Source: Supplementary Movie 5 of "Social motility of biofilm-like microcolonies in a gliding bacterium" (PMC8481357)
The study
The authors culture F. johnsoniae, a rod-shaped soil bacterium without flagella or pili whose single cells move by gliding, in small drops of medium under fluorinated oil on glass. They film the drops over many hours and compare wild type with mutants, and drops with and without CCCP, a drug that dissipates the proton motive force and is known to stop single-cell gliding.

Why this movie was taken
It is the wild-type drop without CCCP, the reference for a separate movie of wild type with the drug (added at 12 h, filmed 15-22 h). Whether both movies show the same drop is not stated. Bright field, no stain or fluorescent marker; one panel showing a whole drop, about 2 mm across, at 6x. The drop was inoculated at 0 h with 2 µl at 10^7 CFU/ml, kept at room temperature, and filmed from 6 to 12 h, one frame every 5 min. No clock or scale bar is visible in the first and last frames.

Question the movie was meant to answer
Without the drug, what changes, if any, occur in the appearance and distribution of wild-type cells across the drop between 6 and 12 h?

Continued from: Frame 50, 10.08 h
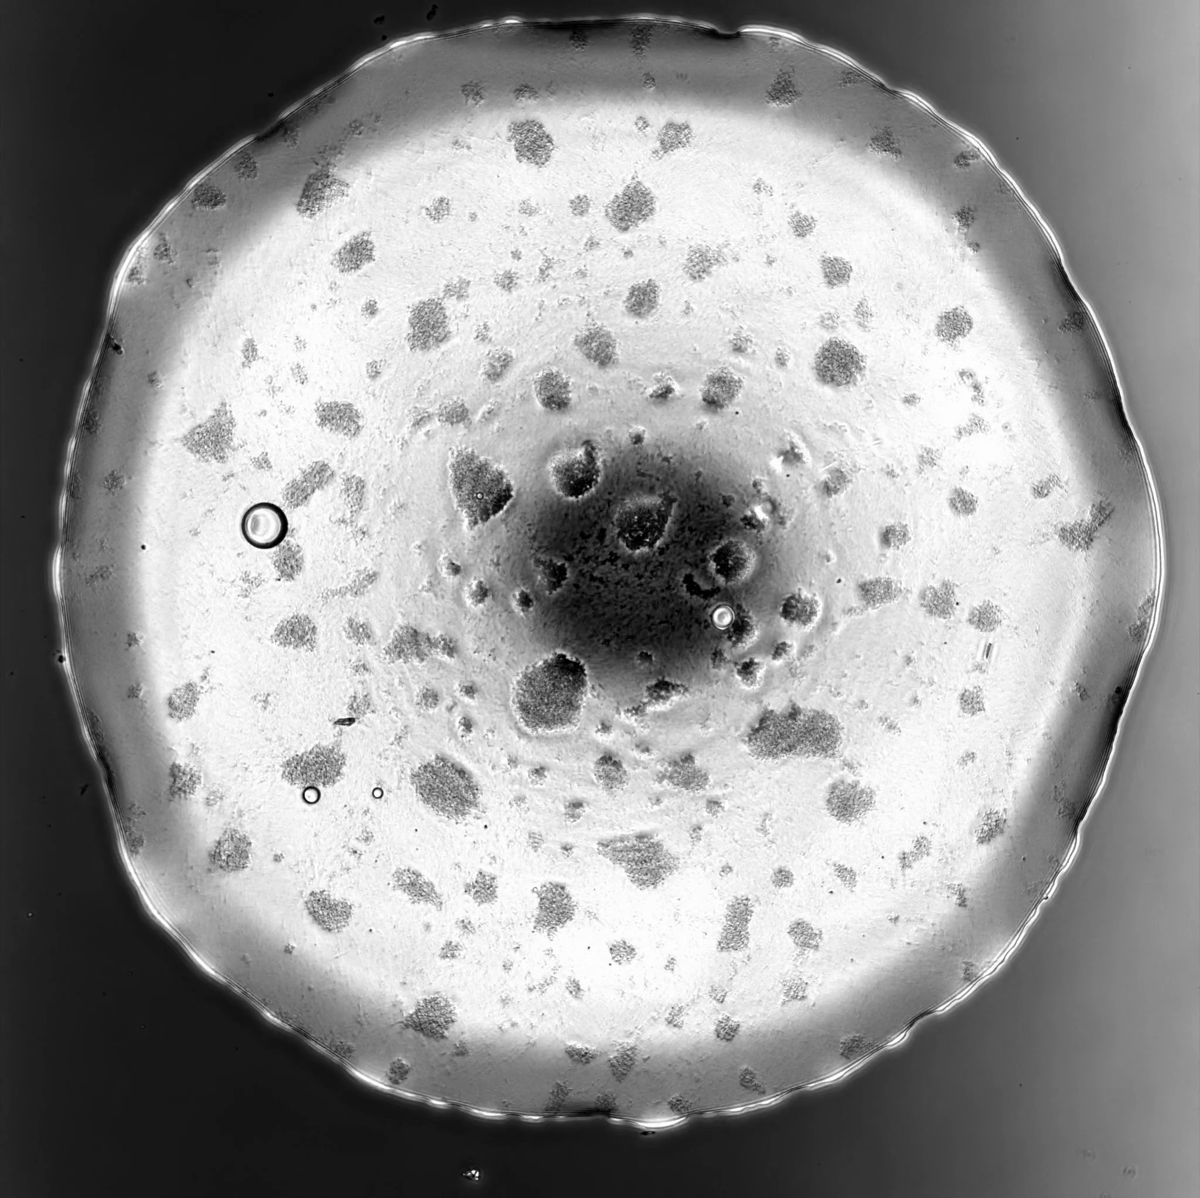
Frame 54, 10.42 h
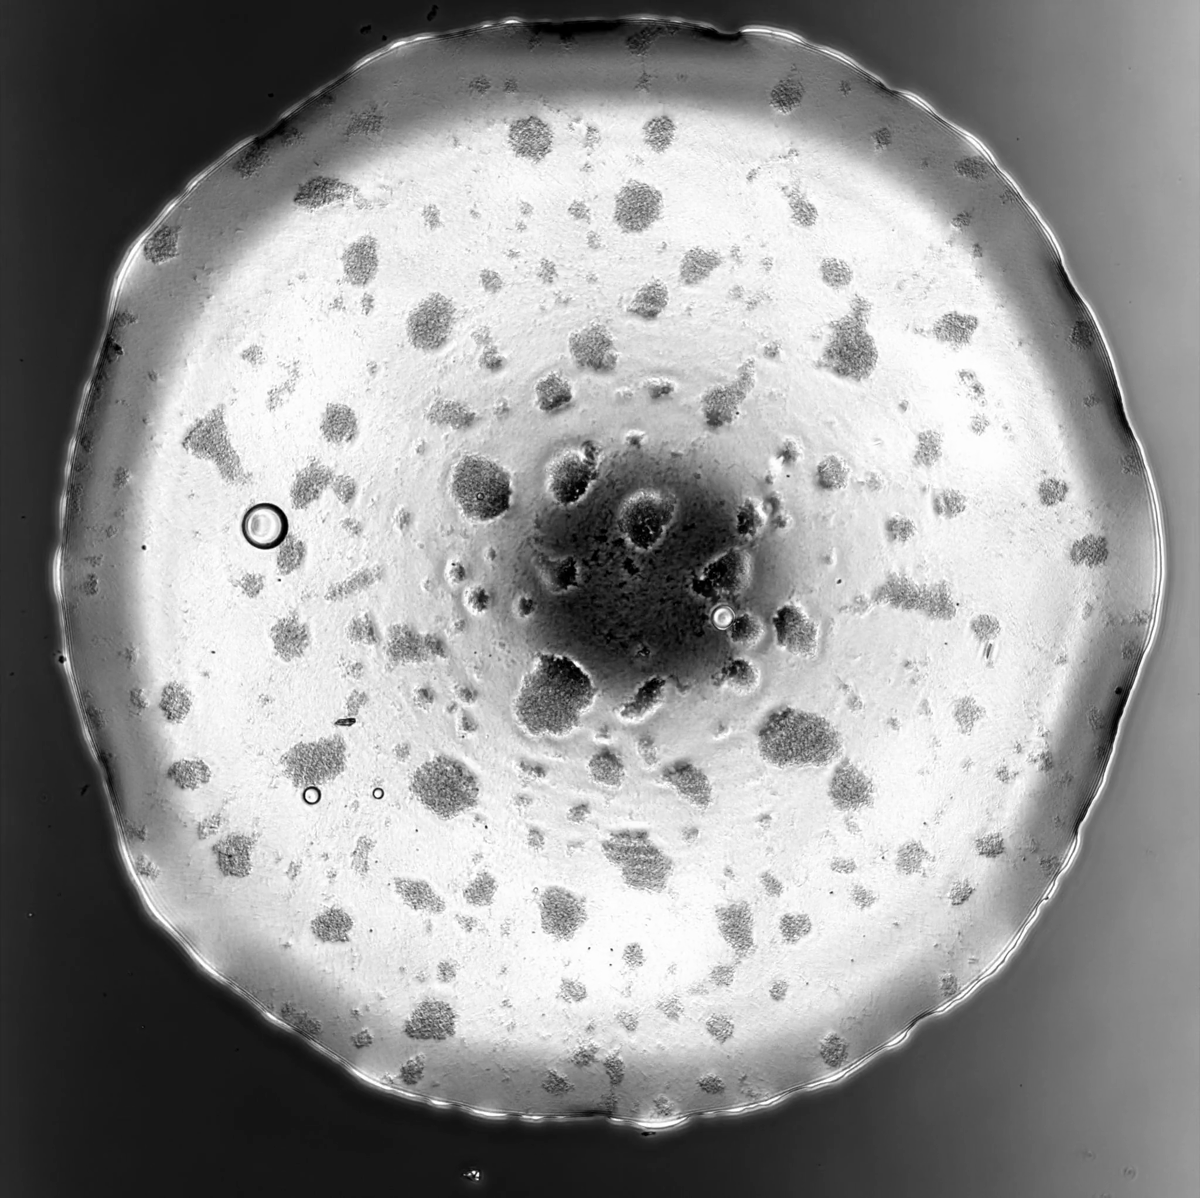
Wild-type clusters keep fusing, and the fused bodies relax toward rounder shapes. The body below and right of the centre, about 165 µm long at 10.08 h, shortens to roughly 140 µm and becomes a blunt oval by 10.25-10.42 h, extending the viscous-like contraction noted earlier. The angular cluster left of the centre rounds up in place too. Halfway to the right rim, two clusters bridge by 10.17 h and form one bar about 130 µm long, not yet rounded. Joining can take minutes, whereas rounding can take tens of minutes.

Clusters also gain cells from small patches: one above and right of the centre loses its round outline as it links with patches just above it, becoming teardrop-shaped. Much the same happens toward the left side, where a triangular cluster touches a separate small patch by 10.25 h and carries it as a tail from 10.33 h. Toward the upper-left rim, a string of loose patches lines up with a cluster and connects to it. Many tails are therefore probably recent joins, although cells gliding outward or local flow could also stretch a cluster. Dispersed grain persists but is fainter than at 9.5 h, probably as cells enter clusters, and aggregation remains local.

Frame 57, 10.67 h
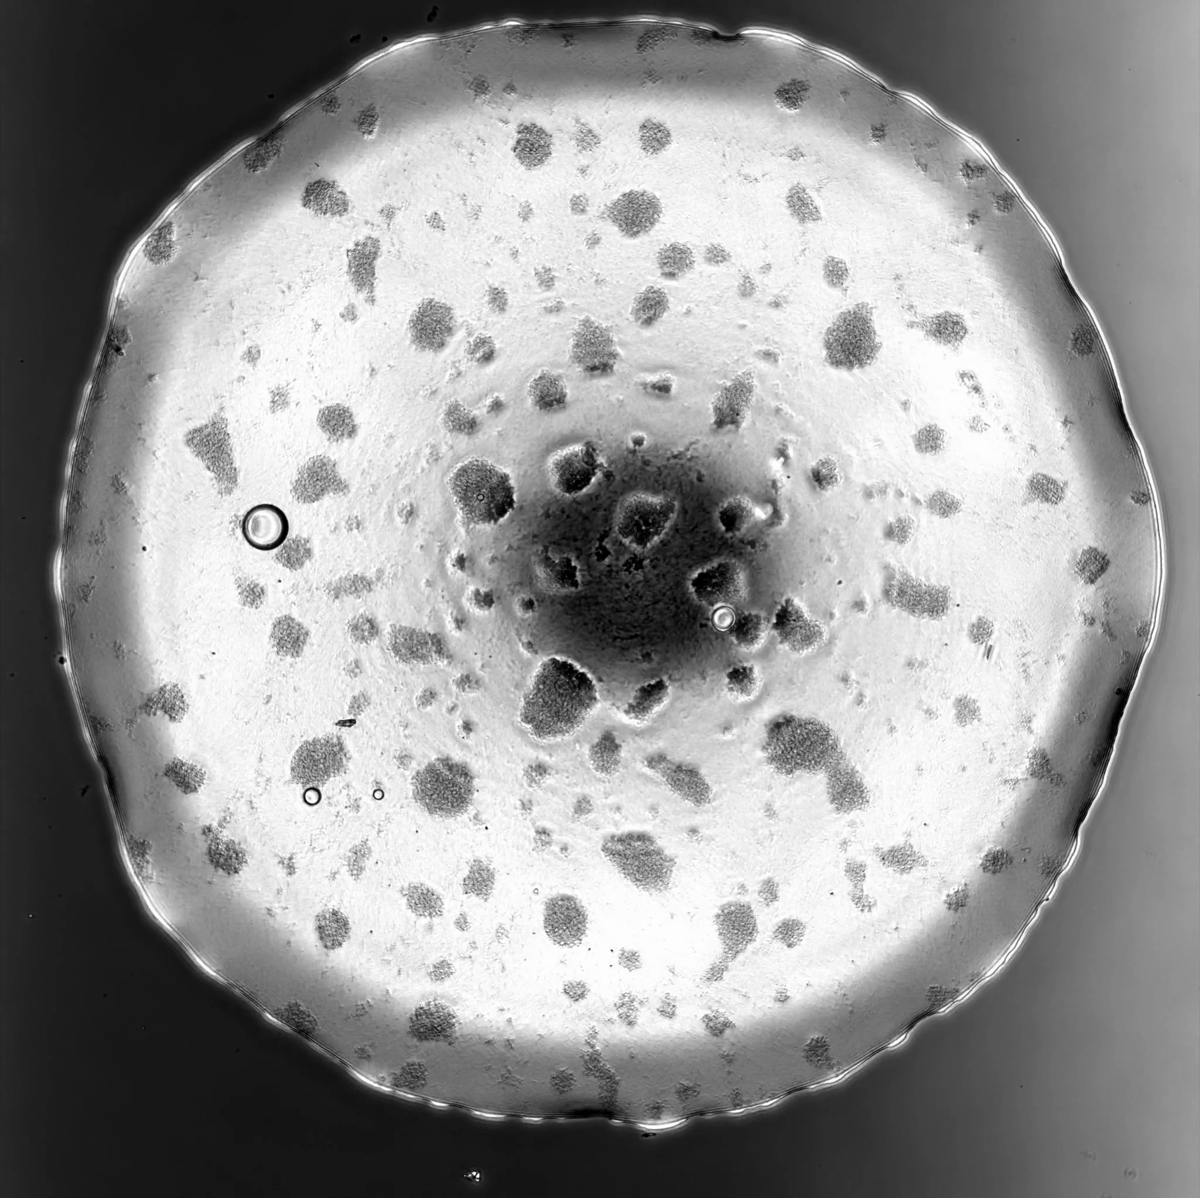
Fusion of wild-type clusters continues, and one sequence shows its steps. Below and right of the centre, the largest oval and its smaller neighbour nearly touch at 10.50 h, share a thin contact by 10.58 h and a broad neck by 10.67 h. Both keep their outlines, so cells are bridging the gap faster than the joined mass can relax.

Earlier joins are relaxing meanwhile. The teardrop above and right of the centre has rounded up, the tailed cluster toward the upper left has compacted, and the bar near the right side is shorter and blockier. Tails are not always lost, though: toward the lower rim, a cluster links with patches beneath it and keeps a tapering tail, while loose patches at the rim itself form a ragged chain.

Cells probably glide along such bridges while adhesion draws the mass together, though local flow could stretch the tails and chains. Large clusters remain widely separated, so joining is still between neighbours.

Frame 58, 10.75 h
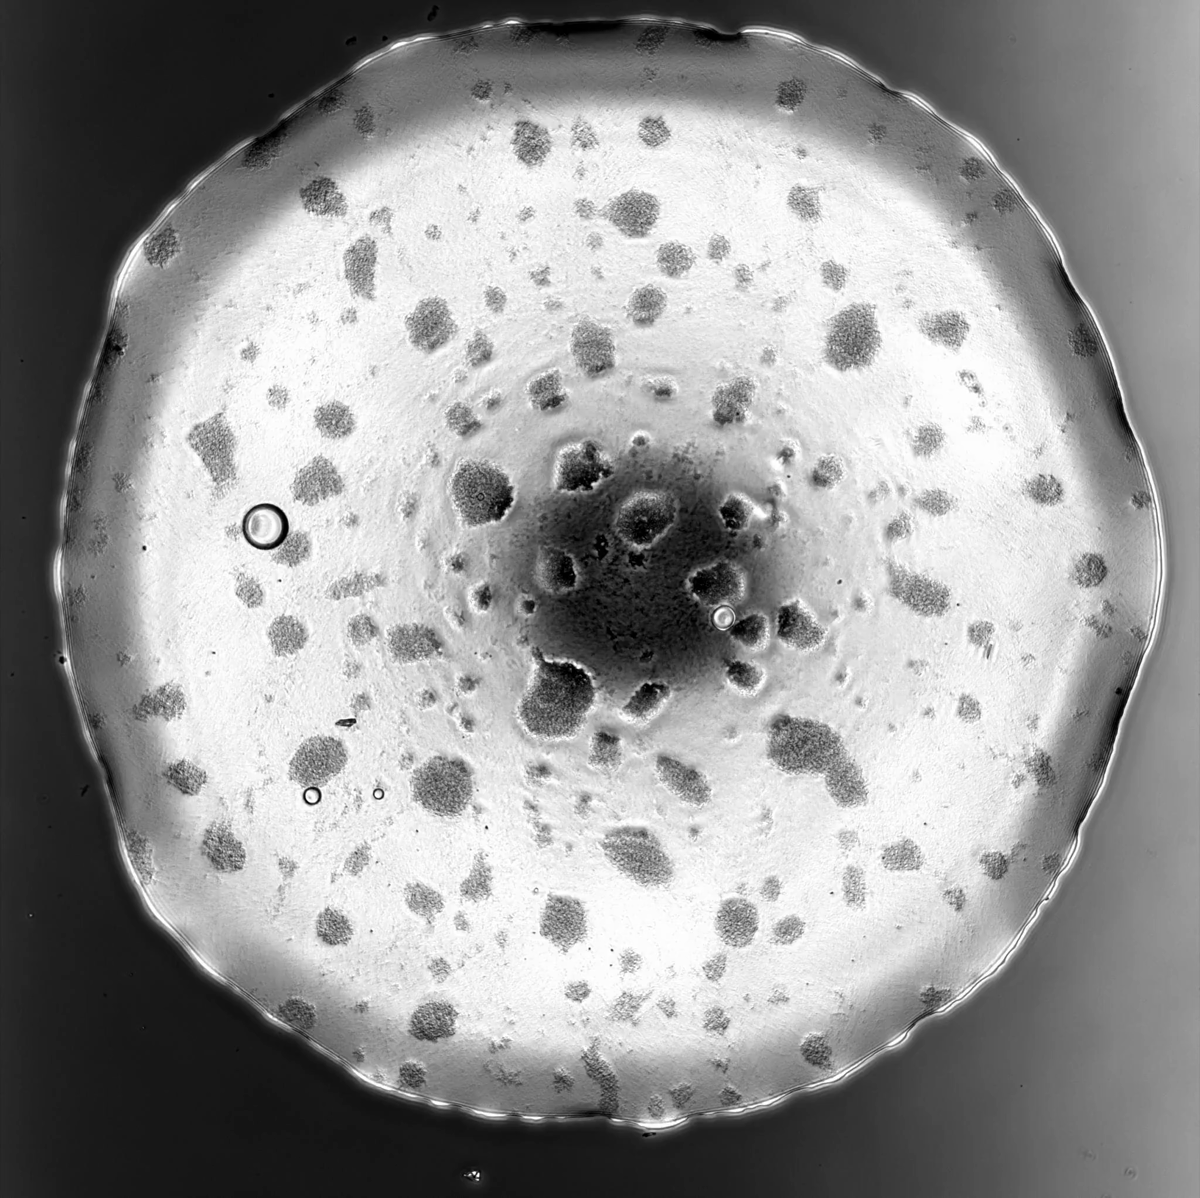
The wild-type cells show that a bridge between groups can fail as well as lead to fusion. Toward the lower rim, the cluster that kept a tapering tail at 10.67 h is now a smooth oval, and a separate small patch lies just beneath it where the tail had been. Part of the tail was probably drawn into the main body while its far end detached, as when a thin liquid neck breaks, although cells gliding apart in both directions would look the same.

The pair below and right of the centre keeps its broad neck with little shortening, so wide contacts seem to hold while the joined mass relaxes slowly. Smaller groups reshape faster: the spindle below the centre loses its ragged end, and loose patches toward the lower right pull into one narrow body.

The big cluster below and left of the centre instead puts out a short horn toward a small patch that was separate five minutes earlier, probably a new and still narrow contact, and a round one near the lower rim turns angular. These opposite changes suggest local cell movement, probably gliding, competing with adhesion.

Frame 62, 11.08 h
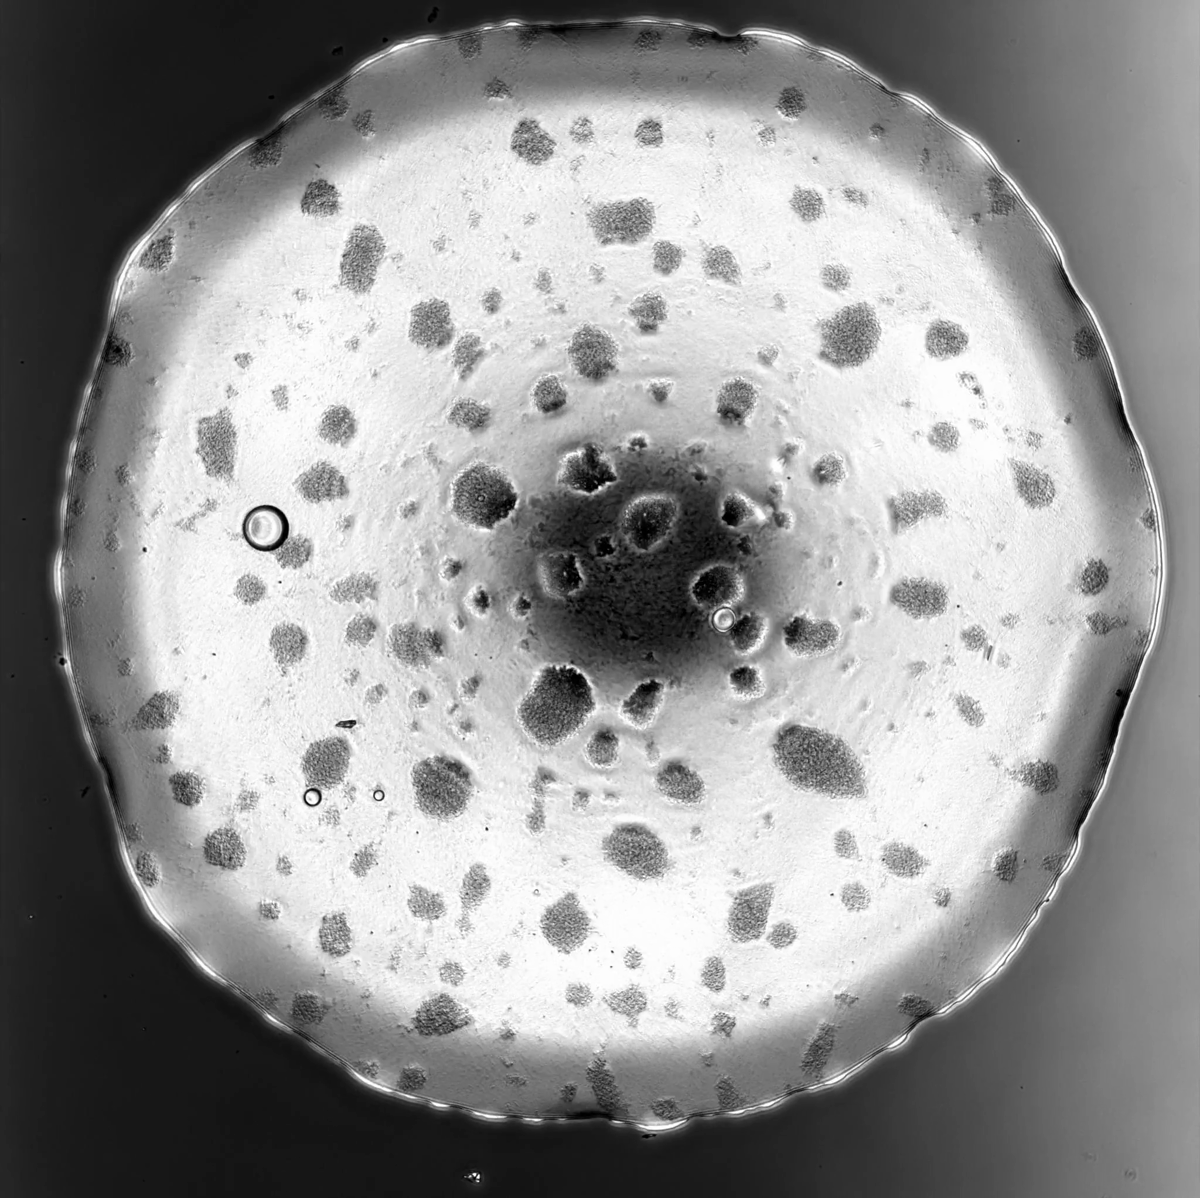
The wild-type cells are completing the joins begun earlier, and larger clusters are absorbing smaller neighbours. In the joined pair below and right of the centre, the notch at the neck fills from 10.83 h and the two outlines become one pointed oval by 11.08 h. The body shortens only about 15%, from roughly 235 to 200 µm, without widening much, so cells fill the concave side before the whole mass rounds up, as in a very viscous droplet.

Small patches merge faster. Toward the lower rim, a round cluster is touched by the patch above it around 10.83 h and has taken it in as a horn by 10.92 h, while a second neighbour stays separate. Similar mergers occur above the centre, right of it, and near the upper-right rim. Contact does not always hold, though: below and left of the centre, the large cluster loses its horn by 10.83 h, reaches the same small patch again at 10.92 h, and by 11.08 h is smooth with the patch still apart.

Cohesion probably drives the mergers, with gliding letting cells rearrange. A cluster near the lower-right rim stretches instead, so local movement or flow still opposes rounding.

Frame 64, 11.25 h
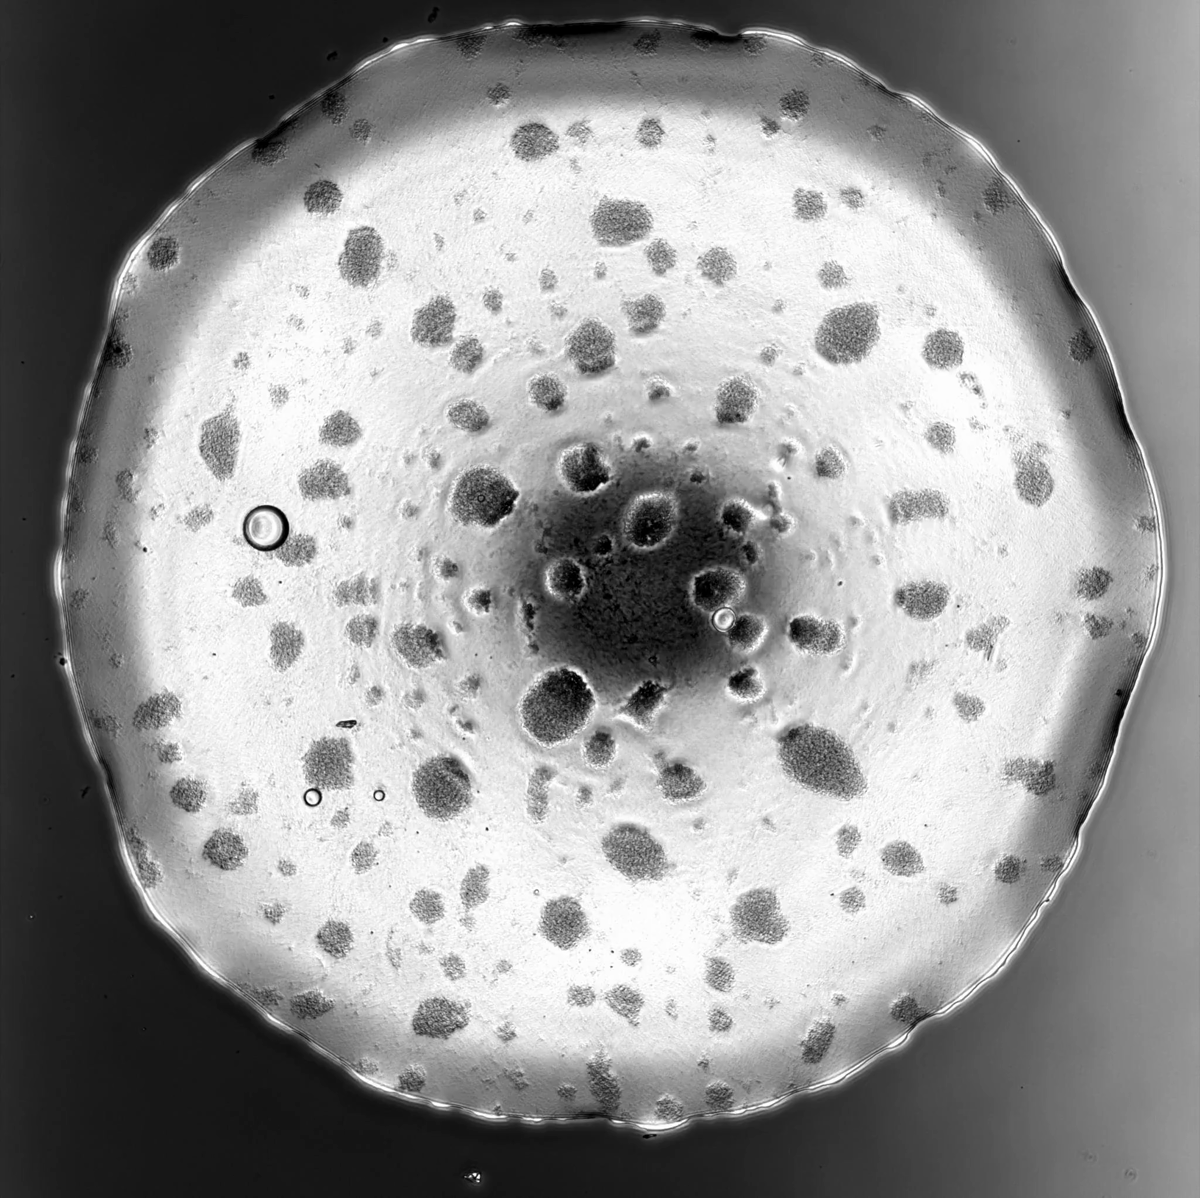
The wild-type cells keep fusing small clusters into larger ones quickly, while the biggest bodies relax slowly. Toward the lower rim, the neighbour that stayed separate at 11.08 h touches the horned cluster by 11.17 h and is largely absorbed by 11.25 h. Only a shallow notch remains, and the horn has been drawn in. The larger pointed oval, by contrast, hardly shortens. Smaller bodies have less distance over which cells must rearrange, as expected for viscous-like coalescence.

Several clusters lose corners without obvious partners, including two beside the dark centre and one toward the lower rim. The stretched cluster near the lower-right rim also shortens, so that elongation was reversible. Rounding is not universal: below the centre, one cluster grows a short tail and loose patches line up into a strand, while another toward the lower left turns squarer.

Adhesion probably favours compact shapes while gliding keeps edges mobile, though local flow could deform some groups.

